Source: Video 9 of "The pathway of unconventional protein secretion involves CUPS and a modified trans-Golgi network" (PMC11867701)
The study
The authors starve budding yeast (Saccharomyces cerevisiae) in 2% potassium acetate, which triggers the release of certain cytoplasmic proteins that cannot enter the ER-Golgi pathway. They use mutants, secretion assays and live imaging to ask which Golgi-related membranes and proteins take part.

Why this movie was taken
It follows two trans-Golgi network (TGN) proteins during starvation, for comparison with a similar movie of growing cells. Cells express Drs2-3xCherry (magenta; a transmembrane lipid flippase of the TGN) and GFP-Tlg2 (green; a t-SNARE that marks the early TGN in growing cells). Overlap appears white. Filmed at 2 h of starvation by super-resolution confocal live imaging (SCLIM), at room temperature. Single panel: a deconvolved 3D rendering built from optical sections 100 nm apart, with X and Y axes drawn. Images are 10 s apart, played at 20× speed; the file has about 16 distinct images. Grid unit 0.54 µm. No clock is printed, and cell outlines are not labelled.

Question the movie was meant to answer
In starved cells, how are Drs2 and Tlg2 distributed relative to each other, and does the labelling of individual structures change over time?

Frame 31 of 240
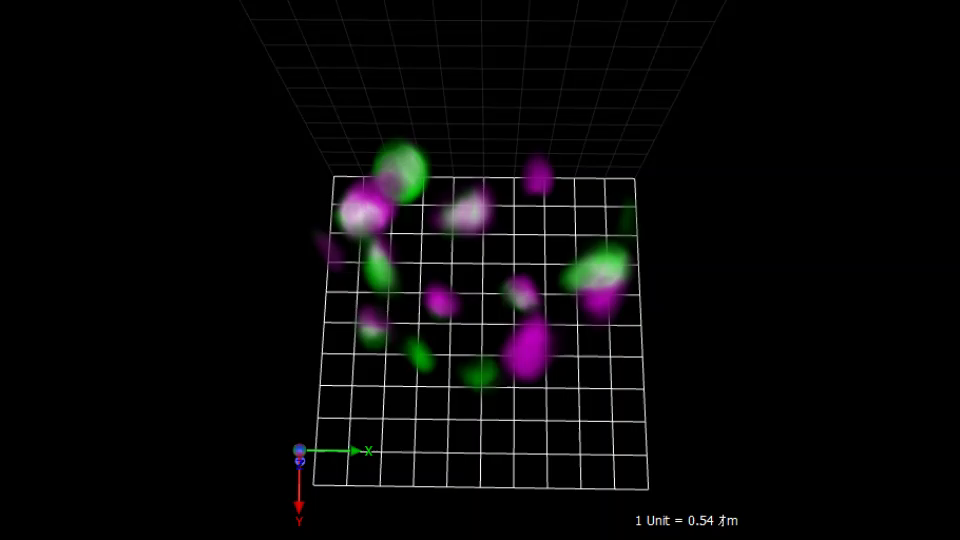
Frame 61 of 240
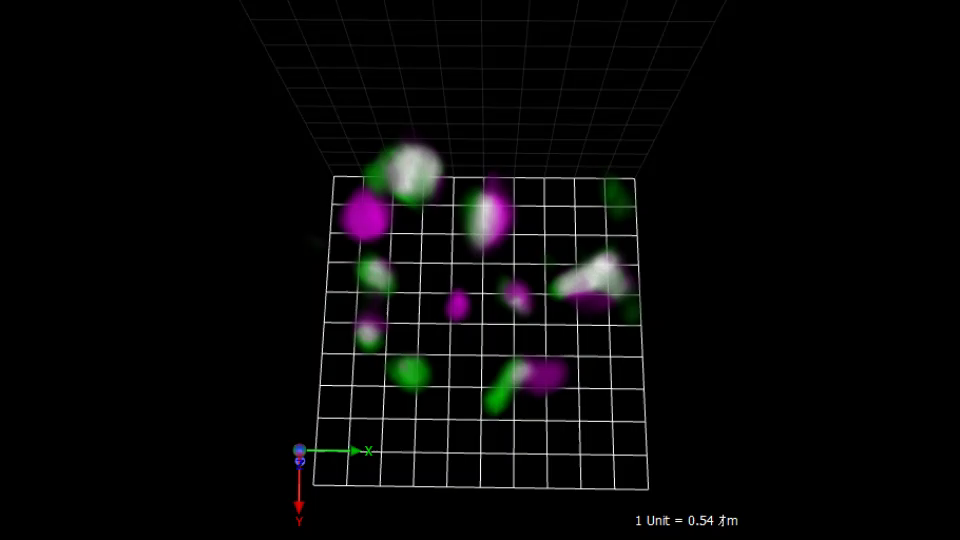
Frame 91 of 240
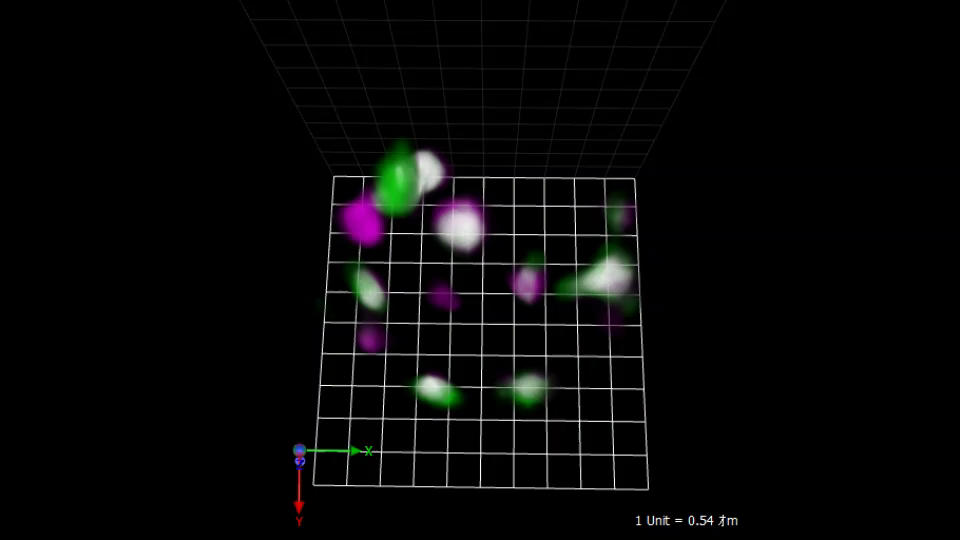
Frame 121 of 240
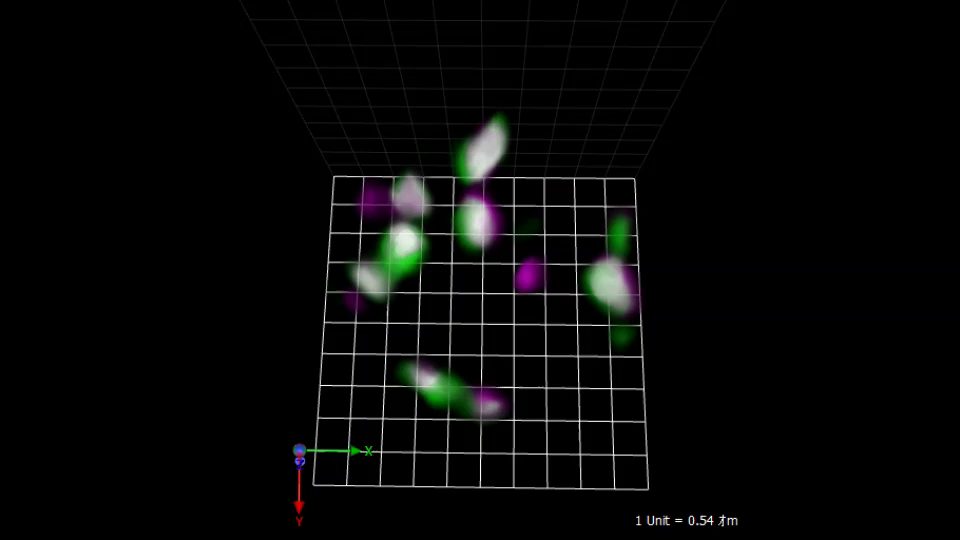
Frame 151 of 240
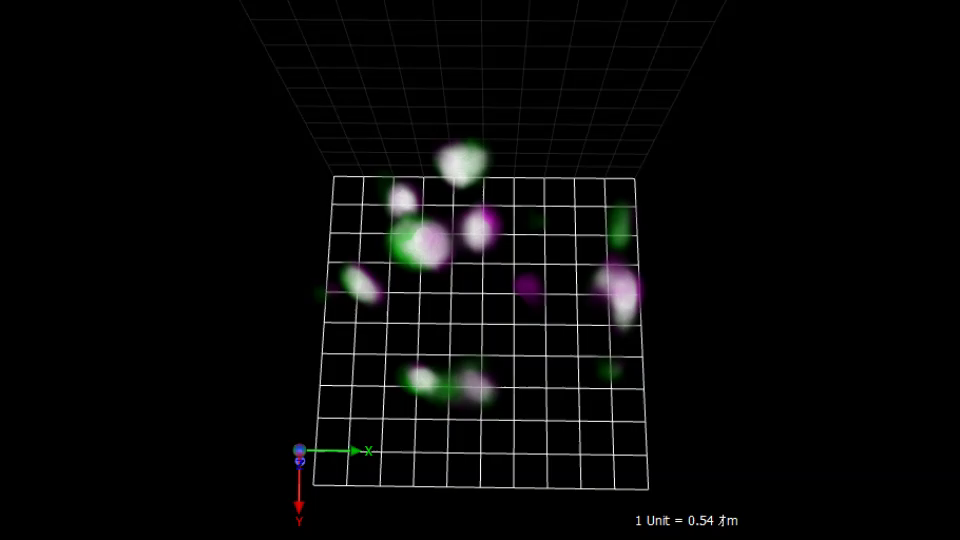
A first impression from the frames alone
One nearly stationary body runs the whole Tlg2-to-Drs2 course: a long mixed plateau, then a fast Tlg2 loss. Seen: the body is Tlg2-dominated at 20 s, mixed from 30 s to about 110 s, Drs2-rich at 120 s, Drs2-only at 130 s and nearly gone at 140 s, while staying within a few tenths of a µm. My notes described only its last stage. Known: maturation predicts Tlg2 before late-TGN proteins. Inference: in the starved cell the two proteins may co-reside for about 80 s before a switch-like loss of Tlg2 within 10-20 s. The limiting step would then be the trigger for Tlg2 retrieval, not Drs2 arrival. Caveat: it touches neighbours at 50 s and 80 s, so replacement by another body is possible.

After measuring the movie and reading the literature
Yeast compartment loses Tlg2 fast, before Drs2
In one starved yeast cell, one small Golgi-derived body carries two marker proteins together for about 90 seconds, then loses the early one (Tlg2) within about 20 seconds while the later one (Drs2) fades behind it; the paper already reports this order from the same cell, only 9 of 21 automatically followed bodies in the two starvation movies ended Drs2-rich (4 ended Tlg2-rich, 8 mixed), and growing cells can lose Tlg2 just as quickly.

What could not be tested comes first. The single-body claim needs 3D tracks from raw data, and the file is a rendered projection. A blind count of how bodies end was run and is not clear-cut: in the two starvation movies 9 of 21 tracks end Drs2-rich, 4 Tlg2-rich and 8 mixed. Merging and linking errors contribute, so this neither proves nor refutes the order for bodies in general.

In growing yeast a TGN cisterna first carries Tlg2, then later proteins, then loses Tlg2. For the left-flank body the end of that course is real. It holds both labels up to 110 s, then Tlg2 falls 71% in one 10-s step and 96% in two, while Drs2 falls 44% and then 69%. Channels are registered. A neighbouring lobe, and mildly one other body, also lose green at that step, but four other bodies or lobes do not, so it is not a whole-frame colour change.

The start is weaker. At 20 s the body emerges from a mixed patch that also yields a second body, and already carries Drs2. It is bridged to that body at 50 s, moves about 0.3 um and touches neighbours at 80 s. Continuity before 90 s is inferred.

The 'plateau' is partly display. Bright pixels crowd onto equal colours, and a body mostly green in Fig 6B is mostly white in the movie. Within a channel my sums follow the published curves, and on these Drs2 climbs about 2.4-fold between 20 and 110 s.

Fast Tlg2 exit is seen in four hand-picked starvation bodies and two growth bodies, where it takes about 8 s. It is not specific to starvation. A longer overlap is one body here, unusual among 20 tracks and unmatched in Video 10; the growth comparison shifts with sampling interval. Two growth bodies carry both labels for at least 32 and about 50 s, with Tlg2 dominant.

Nothing identifies Tlg2 retrieval as the limiting step. In Region 1 of this cell Drs2 arrival lags Tlg2 by about 30-50 s. The trigger is untested.

The paper states this order for starvation and plots it from this very cell, including Tlg2 falling to zero within about 20 s with Drs2 persisting. Earlier SCLIM work showed early Tlg2 departure in growth. I judge this a largely reported example of TGN maturation.

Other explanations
(a) Replacement or exchange among neighbours: different bodies occupy the site, or B delivers Drs2 at 50 and 80-90 s, stretching the overlap. For: the 50-s bridge, jumps of about 0.3 um, B abutting A at 80 s then no longer visible. Against: continuous shape and position from 90 to 140 s. About 35% for the early part, about 10% for the final loss.
(b) Display artefact flattens the 'plateau'. For: G=R crowding; white in the movie where the figure is mostly green. Against: each channel tracks the plotted curves. It does not create the loss. About 60% likely to contribute.
(c) Bleaching, focus, channel shift or a frame-specific display change at 120 s. For: one neighbouring lobe and, mildly, an upper-left body shift to magenta at the same step. Against: four other discs keep their ratio, channel shift is 0 px, and A stays magenta at 130 s. About 7%.
(d) Carrier formation or consumption of the modified TGN, as the paper proposes. Drs2 falls in the same interval as Tlg2. Compatible, about 30%, not separable without carrier markers.
(e) Overlap truly lengthened by starvation. For: A about 90 s; Fig S3 Pearson rise; balanced runs median 40 and 30 s in starvation against 8 s in growth. Against: the growth median becomes 24 s when the same movie is sampled every 8 s (5 tracks), so it depends on sampling; growth bodies carry both labels for at least 32 and about 50 s, though greener; A is unusual among 20 tracks. About 15%.

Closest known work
Nearest: PMC11867701 (opened; source). Same order, same cell, same fast Tlg2 loss plotted for another body. Left as new: only one body carrying both labels for about 90 s before the loss, with no stated duration in the passages read.
PMC6703704 (opened; Tojima 2019): SCLIM in yeast, Tlg2 before Sec7 and clathrin, clathrin rising during Tlg2 decay in segregated zones; the passages read do not cover Drs2 or starvation.
PMC10361720 (opened; Toshima 2023): Tlg2 appears and disappears before Sec7, gradually replaced in one structure; the passages read do not time Drs2.
PMC10950332 (opened; Tojima 2024): peak-to-peak times of late Golgi proteins, Tlg2 as early-TGN marker; the Tlg2 and Drs2 passages do not time Drs2.
Searches for Drs2 timing and for potassium acetate starvation TGN dynamics returned the source paper as the only direct match.

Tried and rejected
Channel misregistration: best shift 0 px. Repeated or spliced images: none. Whole-frame dimming as the cause: it affects both channels about equally, whereas A loses 71% Tlg2 and 44% Drs2. My first statement that no other body loses green at 120 s was wrong and is withdrawn. Rim-only (dim pixel) ratio: green fraction 0.61 to 0.47 over 20-110 s, then 0.32 and 0.09, so the late drop survives. Fixed-site measurement at 0-50 s mixes in neighbours. Discs in Video 10 at 20-40 s also include neighbours. Automatic nearest-neighbour tracking recovers A and B but fragments growth bodies at 4 s, so its growth counts (2 of 10 Drs2-rich last, 6 of 10 Tlg2-rich) are weak. One Video 10 body changes gradually, over about 100 s. The Video 8 lower body loses Tlg2 in several steps. 3D depth cannot be recovered.

